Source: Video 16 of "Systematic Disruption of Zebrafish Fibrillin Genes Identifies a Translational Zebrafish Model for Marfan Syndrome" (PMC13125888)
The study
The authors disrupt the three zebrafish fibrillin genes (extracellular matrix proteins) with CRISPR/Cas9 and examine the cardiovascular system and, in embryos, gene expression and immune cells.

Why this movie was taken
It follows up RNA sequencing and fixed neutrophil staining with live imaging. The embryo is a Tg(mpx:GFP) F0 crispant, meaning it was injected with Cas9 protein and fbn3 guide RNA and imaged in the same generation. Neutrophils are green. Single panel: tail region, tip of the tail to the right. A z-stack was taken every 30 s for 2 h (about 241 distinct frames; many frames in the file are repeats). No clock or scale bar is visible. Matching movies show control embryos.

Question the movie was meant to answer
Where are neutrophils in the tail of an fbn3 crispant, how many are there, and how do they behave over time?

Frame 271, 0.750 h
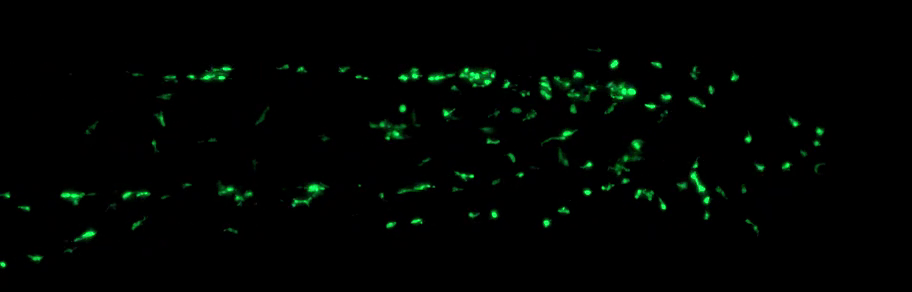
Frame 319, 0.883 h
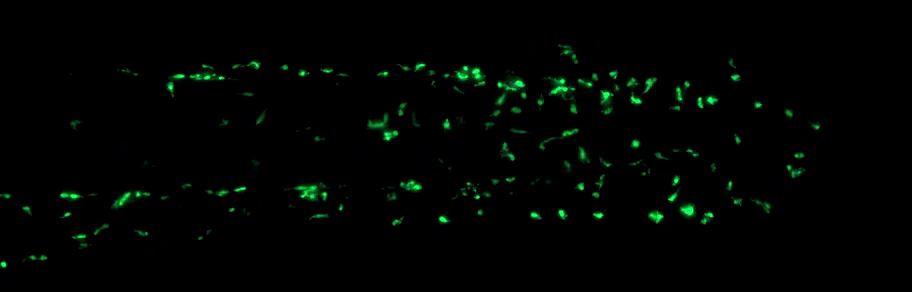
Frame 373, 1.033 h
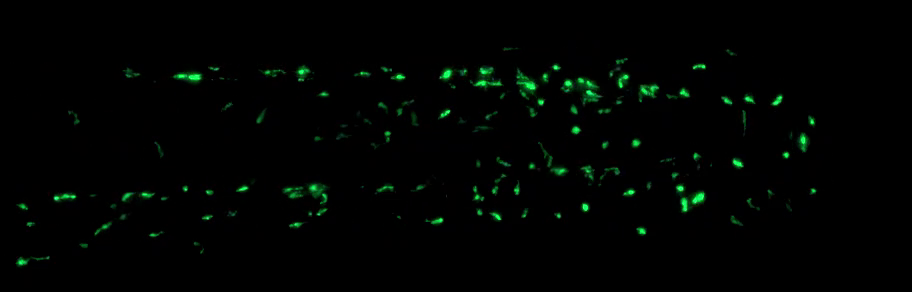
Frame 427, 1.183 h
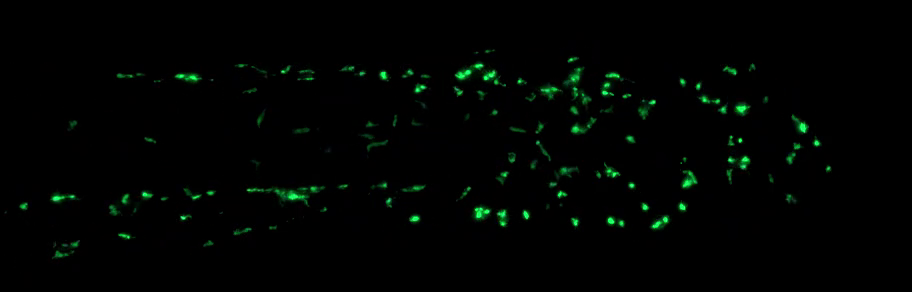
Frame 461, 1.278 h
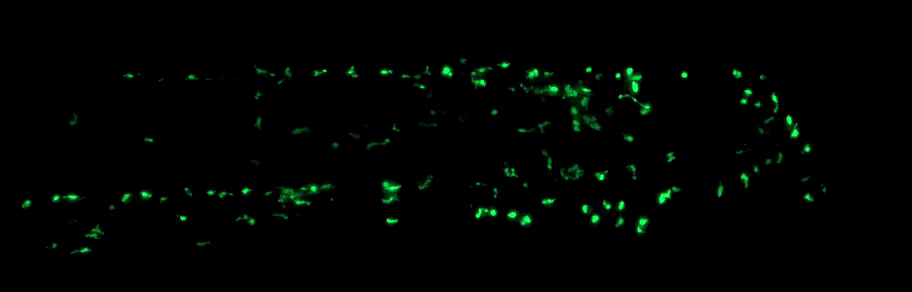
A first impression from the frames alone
A fixed parking site changes occupant, and the newcomer takes on the old occupant's place and shape. Seen: a dim, wedge-shaped cell holds one spot from about 0.683 to 1.542 h while neighbours turn over. The dorsal gathering reaches it by 1.600 h, and by 1.656 h the spot is empty. A comma-shaped neighbour, lying just ventral and trunkward since about 1.467 h, then moves in steps toward the spot (1.714, 1.769, 1.822 h). By 1.883 h it sits there with a similar wedge shape and stays to the end. Inference: the tissue has a small pocket or adhesive spot that sets both the cell's position and its shape, and a passing cluster can take the occupant away. The notes treat these as ordinary stationary cells and miss the replacement. Whether the first cell joined the cluster or sank out of view cannot be seen.

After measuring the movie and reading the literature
One immune cell leaves, a neighbour takes its spot
Once in one movie of a zebrafish embryo with disrupted fibrillin-3, an immune cell that had sat still for about an hour moved into a nearby cluster, and a different immune cell parked about one cell length away crept into the same spot, although nothing shows that the spot itself is special.

What lies at the spot, and whether the two cells shared a depth, cannot be tested from this file: it has no z-stacks and no second label. What follows rests on one event.

That event is real. A neutrophil crept into a position between the dorsal cell line and the midline, settled by about 0.6 h, and held it to about a pixel until 1.55 h. Its 62-min automatic dwell was the longest of any interstitial cell. A dorsal cluster came close; the cell stretched dorsally and merged with it in projection. The spot went black, its mean signal falling from 81 to 0. A second neutrophil, seen beside the first for about six minutes, had been parked about 14 px away, drifting slowly closer at 0.2-0.4 px/min. From 1.625 h, as the spot emptied, its net speed rose to 0.8-1.0 px/min. It reached within 0.5 px of the old centre, slowed again, and was 1.8 px off when the file ended. Drift of at most 0.2 px between blocks cannot explain this.

The reader inferred a pocket that sets position and shape. The shape part is not supported: the newcomer resembled the resident almost as well before moving (0.945) as after (0.956), and their orientations differ. The position part is undecided. An automated screen found more reuse of darkened sites than expected within 3 px (11 against 4.9, p=0.01) but not within 2 px (4 against 1.8, p=0.11). I then inspected the nine unique sites. Only this one shows a clear change of occupant; (607,109) is one cell swinging out and back, (163,198) looks like one cell fading and returning, and the others are ambiguous or crowded. Leaving the target out, 1 of 37 later nearby dwells fell within 2 px (0.37 expected) and 2 within 3 px (about 0.8 expected), no clear excess. A link to segment spacing also failed after merging repeated dwells.

I therefore favour ordinary short-range crawling into freed space. A parking site remains possible, as does a neighbour effect: the speed change fits release from a departing cell, but cause is untested and n is one. No replacement was verified in three other movies, which have few cells in this region, so nothing points to fibrillin loss.

The paper's text and Figure 6 give abundance and patrolling only; its supplementary pictures could not be displayed. The nearest opened work shows lymphocytes crossing vessel walls in turn at hot spots. What is left as new is a single timed interstitial replacement. Original z-stacks with a vessel or muscle-boundary reporter would decide it.

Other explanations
1. A special parking site, such as a pocket or adhesive patch (about 28%). FOR: end point within 1 px, long stay, raw reuse excess p=0.01, interstitial reuse 4 vs 0.6 within 2 px, p=0.006. AGAINST: that interstitial count includes double counting and is 4 vs 1.4, p=0.066, within 3 px; site (607,109) is the same cell swinging out and back, and (163,198) looks like one small cell fading and returning; identity at (635,142) is ambiguous, because a cell emerges from a merged pair. The excess is not clear without the target event. The site-sets-shape part is not supported.
2. Neighbour effect: departure releases repulsion, or the newcomer follows a cue from the leaving cell or cluster (about 17%). FOR: net speed rises about threefold to fourfold when the spot empties. AGAINST: n=1, and it stops instead of joining the cluster. Cause untested.
3. Resident never left, or was hidden (about 4%). AGAINST: continuous dorsal streak and a black spot. That the movie is a maximum projection is inferred.
4. Drift or repeated frames (about 1%): excluded.
Different depth of the two cells cannot be excluded and would weaken rival 1.

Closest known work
Nearest opened: PMC9715433 (passages), venule hot spots in mouse lymph node where 2-3 lymphocytes cross one after another in 3 h. Same: different leukocytes using one site in turn. Different: vessel-wall crossing, many cells, mouse, lymphocytes.
PMC8298094 (passages opened): zebrafish wound swarms form around a rounded, non-motile pioneer neutrophil. Same: a static neutrophil near a cluster. Different: the cluster forms on it; no successor described in the passages read.
PMC12675291 (passages opened): neighbouring skin macrophages do not reorganise to fill lost niches; a contrast.
Not opened, abstracts only: PMC6456621, PMC9672103, PMC8437435, PMC4859536, leukocyte extravasation hotspots or guided exit sites.
Left as new: a single timed example of one interstitial neutrophil replacing another at the same projected point.

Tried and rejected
Site reuse as a general property: first count 23 vs 7.5 includes track breaks; with a dark gap, 11 vs 4.9, which is 9 unique sites. On inspection one is a clear change of occupant, two look like the same cell, and the rest are ambiguous or crowded. Proximity test without the target: no clear excess. Segmental spacing: p=0.002 raw, p=0.18-0.89 after merging repeated dwells. Site-imposed shape: match existed before the move. fbn3 specificity: mmc12, a probable control, also exceeds null within 2 px (9 vs 3.3, p=0.01) but not within 3 px (12 vs 8.0, p=0.13); mmc13 0 vs 0.2 and mmc14 4 vs 5.4 do not. Hidden resident: rejected.

